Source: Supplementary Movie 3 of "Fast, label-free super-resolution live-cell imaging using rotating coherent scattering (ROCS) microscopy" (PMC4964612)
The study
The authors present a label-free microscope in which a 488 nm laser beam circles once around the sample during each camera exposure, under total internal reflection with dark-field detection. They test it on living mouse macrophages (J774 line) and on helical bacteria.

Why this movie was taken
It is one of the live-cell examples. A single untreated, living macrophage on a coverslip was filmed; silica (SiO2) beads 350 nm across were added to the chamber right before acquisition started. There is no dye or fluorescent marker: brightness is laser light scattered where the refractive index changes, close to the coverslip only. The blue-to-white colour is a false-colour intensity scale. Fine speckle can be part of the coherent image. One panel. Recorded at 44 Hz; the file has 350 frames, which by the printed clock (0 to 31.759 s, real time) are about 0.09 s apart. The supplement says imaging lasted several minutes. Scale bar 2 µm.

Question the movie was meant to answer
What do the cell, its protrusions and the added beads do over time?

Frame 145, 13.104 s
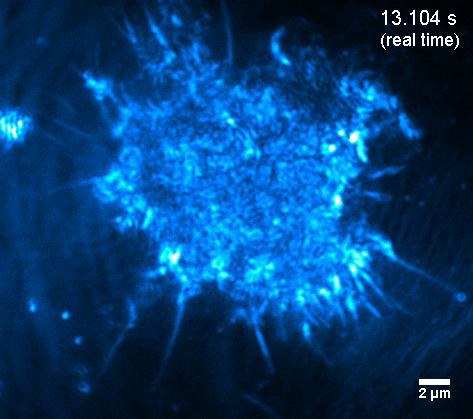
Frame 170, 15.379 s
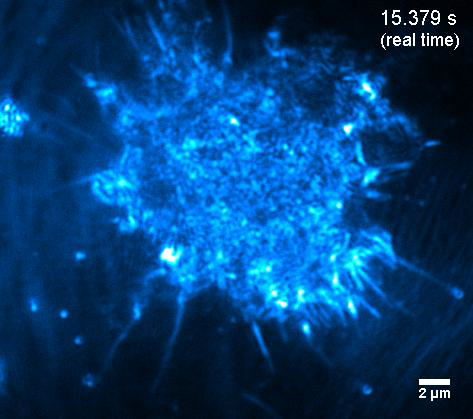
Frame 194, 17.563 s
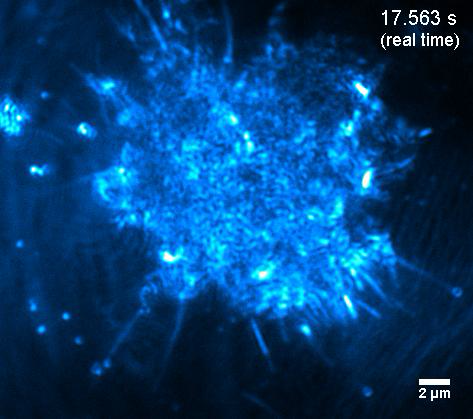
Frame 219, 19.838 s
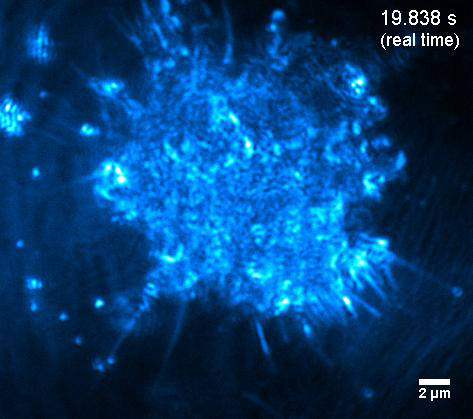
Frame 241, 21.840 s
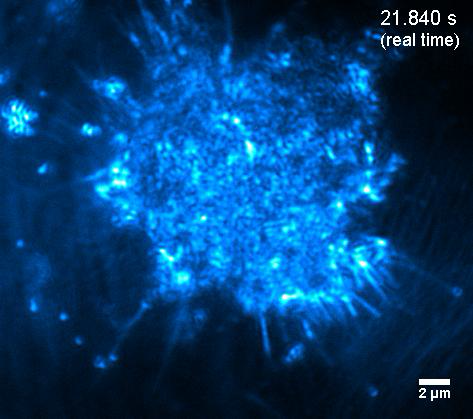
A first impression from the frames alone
Bead travels several micrometres along a filopodium whose outer end seems to stay put. The frames show a bead-like particle moving about 4.7 µm bodyward between about 13 and 26.5 s, with a pause. A thin shaft is still visible beyond it afterwards, and spots stuck to the glass nearby do not move. Bead pulling by macrophages is usually described as whole-filopodium retraction. Here the cargo may instead slide along a persisting shaft, at up to about 0.6 µm/s, faster than the flow-borne beads cited in the notes. Inference: coupling to actin flow plus a second pull, or slack release. The shaft beyond the bead could also be a second filopodium or an outer part returning to focus.

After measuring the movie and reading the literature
Beads ride inward along filopodia whose shafts persist
On a living macrophage, glass beads caught on thin protrusions travelled towards the cell, and on 2 of 3 protrusions (plus 1 on a second cell) a thin thread remained visible beyond the bead, probably because the moving core of the protrusion carries the beads in, as this paper and others already describe.

What cannot be tested comes first: the movie has no actin or membrane label and no inhibitor, and no fixed-cell bead control was opened, so the cause is inferred. What can be seen is this.

A macrophage filopodium may bring in a particle by shortening as a whole, or by staying in place while its core flows inward with the particle attached. In Movie 3, beads moved inward on 3 of 3 filopodia tracked. On 2 of 3 a thin thread is detected beyond the bead; one filopodium on a second cell, in Movie 1, shows the same. On the third filopodium the bead sits at the end, moves 1.3 µm, and no thread is seen beyond it, as in ordinary tip retraction.

The reader's bead moves 4.9 µm in stages: 0.20, 0.41, a pause, 0.49 and 0.78 µm/s, then stops, while a stuck spot stays at or below 0.01 µm/s. The thread beyond it beats displaced control lines in most windows, but its outermost piece is lost at frames 240-296 and returns as the image brightens at 297-300. A short tip retraction is therefore possible.

Is the bead sliding on a still shaft, or carried? A knot on this shaft was moving inward before any bead landed. Marks on the inner shaft move at 0.14, 0.23, -0.05 and 0.46 µm/s when the beads move at about 0.20, 0.41, 0.03 and 0.46-0.49, so shaft and beads share a pause and a restart. Two beads keep their spacing. This favours being carried, on this one filopodium. Against it, marks reach only 0.27 µm/s when the beads do 0.69, so slack, buckling or true sliding may add to the last burst; and the Movie 1 bead first goes outward. A hidden parallel filopodium remains a rival, because the first bead rides about 0.33 µm off the visible shaft.

The nearest paper is the source itself: it describes beads along adherent filopodia at 135-390 nm/s, carried by a myosin-driven backbone, and its Figure S5 shows the shaft persisting beyond the bead. Papillomavirus particles on filopodia and side-bound beads on tip-held tethers behave alike. What remains new is one staged track with shared pauses and a peak about twice the source's filopodial speed: a modest addition to a known process.

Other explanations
1. Separate unseen parallel filopodium pulls bead A1: about 15%. For: A1's centre is about 6 px left of the visible shaft in the same row, roughly 0.33 µm perpendicular. Against: side attachment of a 350 nm bead gives a similar offset; A2, near the axis, moves alike; B repeats it.

2. Whole filopodium retracts, leaving a retraction fibre or membrane tether: about 20%. For: A's outermost part is lost during the fast pull, and on C no thread is seen beyond the bead, so C looks like tip retraction. Against: A's thread at y381-388 and B's outer shaft are detected throughout.

3. Thread only appears by refocusing or brightening: about 3%. The step at 297-300 exaggerates it, but it is detected before the step.

4. Drift, settling or fluid flow: about 2%. Stuck spots stay; two beads and shaft marks stop and restart together.

Slack release for the 0.78 µm/s phase is compatible with the main explanation and untested.

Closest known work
Nearest: PMC4964612 (source, opened): same cell line, beads and behaviour, with mechanism proposed. Left as new: Movie 3's staged track, shaft marks sharing the beads' pause on one filopodium, and a peak about twice the source's fastest filopodial value.

PMC2518865 (opened): papillomavirus particles on HeLa filopodia and retraction fibres move at the actin-flow rate, 2.2 µm/min, same speed on one protrusion, stopped by blebbistatin. Same common transport; differs in cargo and cell, and is about 5-20 times slower.

PMC8960877 (opened): side-bound beads on tip-held tethers move inward at 150 ± 131 nm/s with actin flow, and shafts buckle. Differs in cells and an artificially held tip.

PMC8975811 (opened): follow-up ROCS paper; actin backflow up to 5 µm/s in a filopodium after latrunculin. No matching bead transport in the passages read.

PMC6689027 (opened): beads on filopodium tips; myosin X patches move inward at 31-84 nm/s.

Kohler & Rohrbach, "Surfing along filopodia": cited by the source, not found by search, not opened.

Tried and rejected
Registration for drift was dominated by static stripes on the right; stuck spots used instead. Row fits at y405 locked onto a background streak. The A2 point tracker jumped at frames 250-255, and a shaft-mark tracker failed at 238-252; cross-correlation replaced it. The Movie 1 point tracker jumped; kymograph maxima replaced it. In a check the "right filopodium bead" track used a wrong seed and is discarded; a check is the corrected track. C's beyond-bead ridge test is confounded by the bead halo.

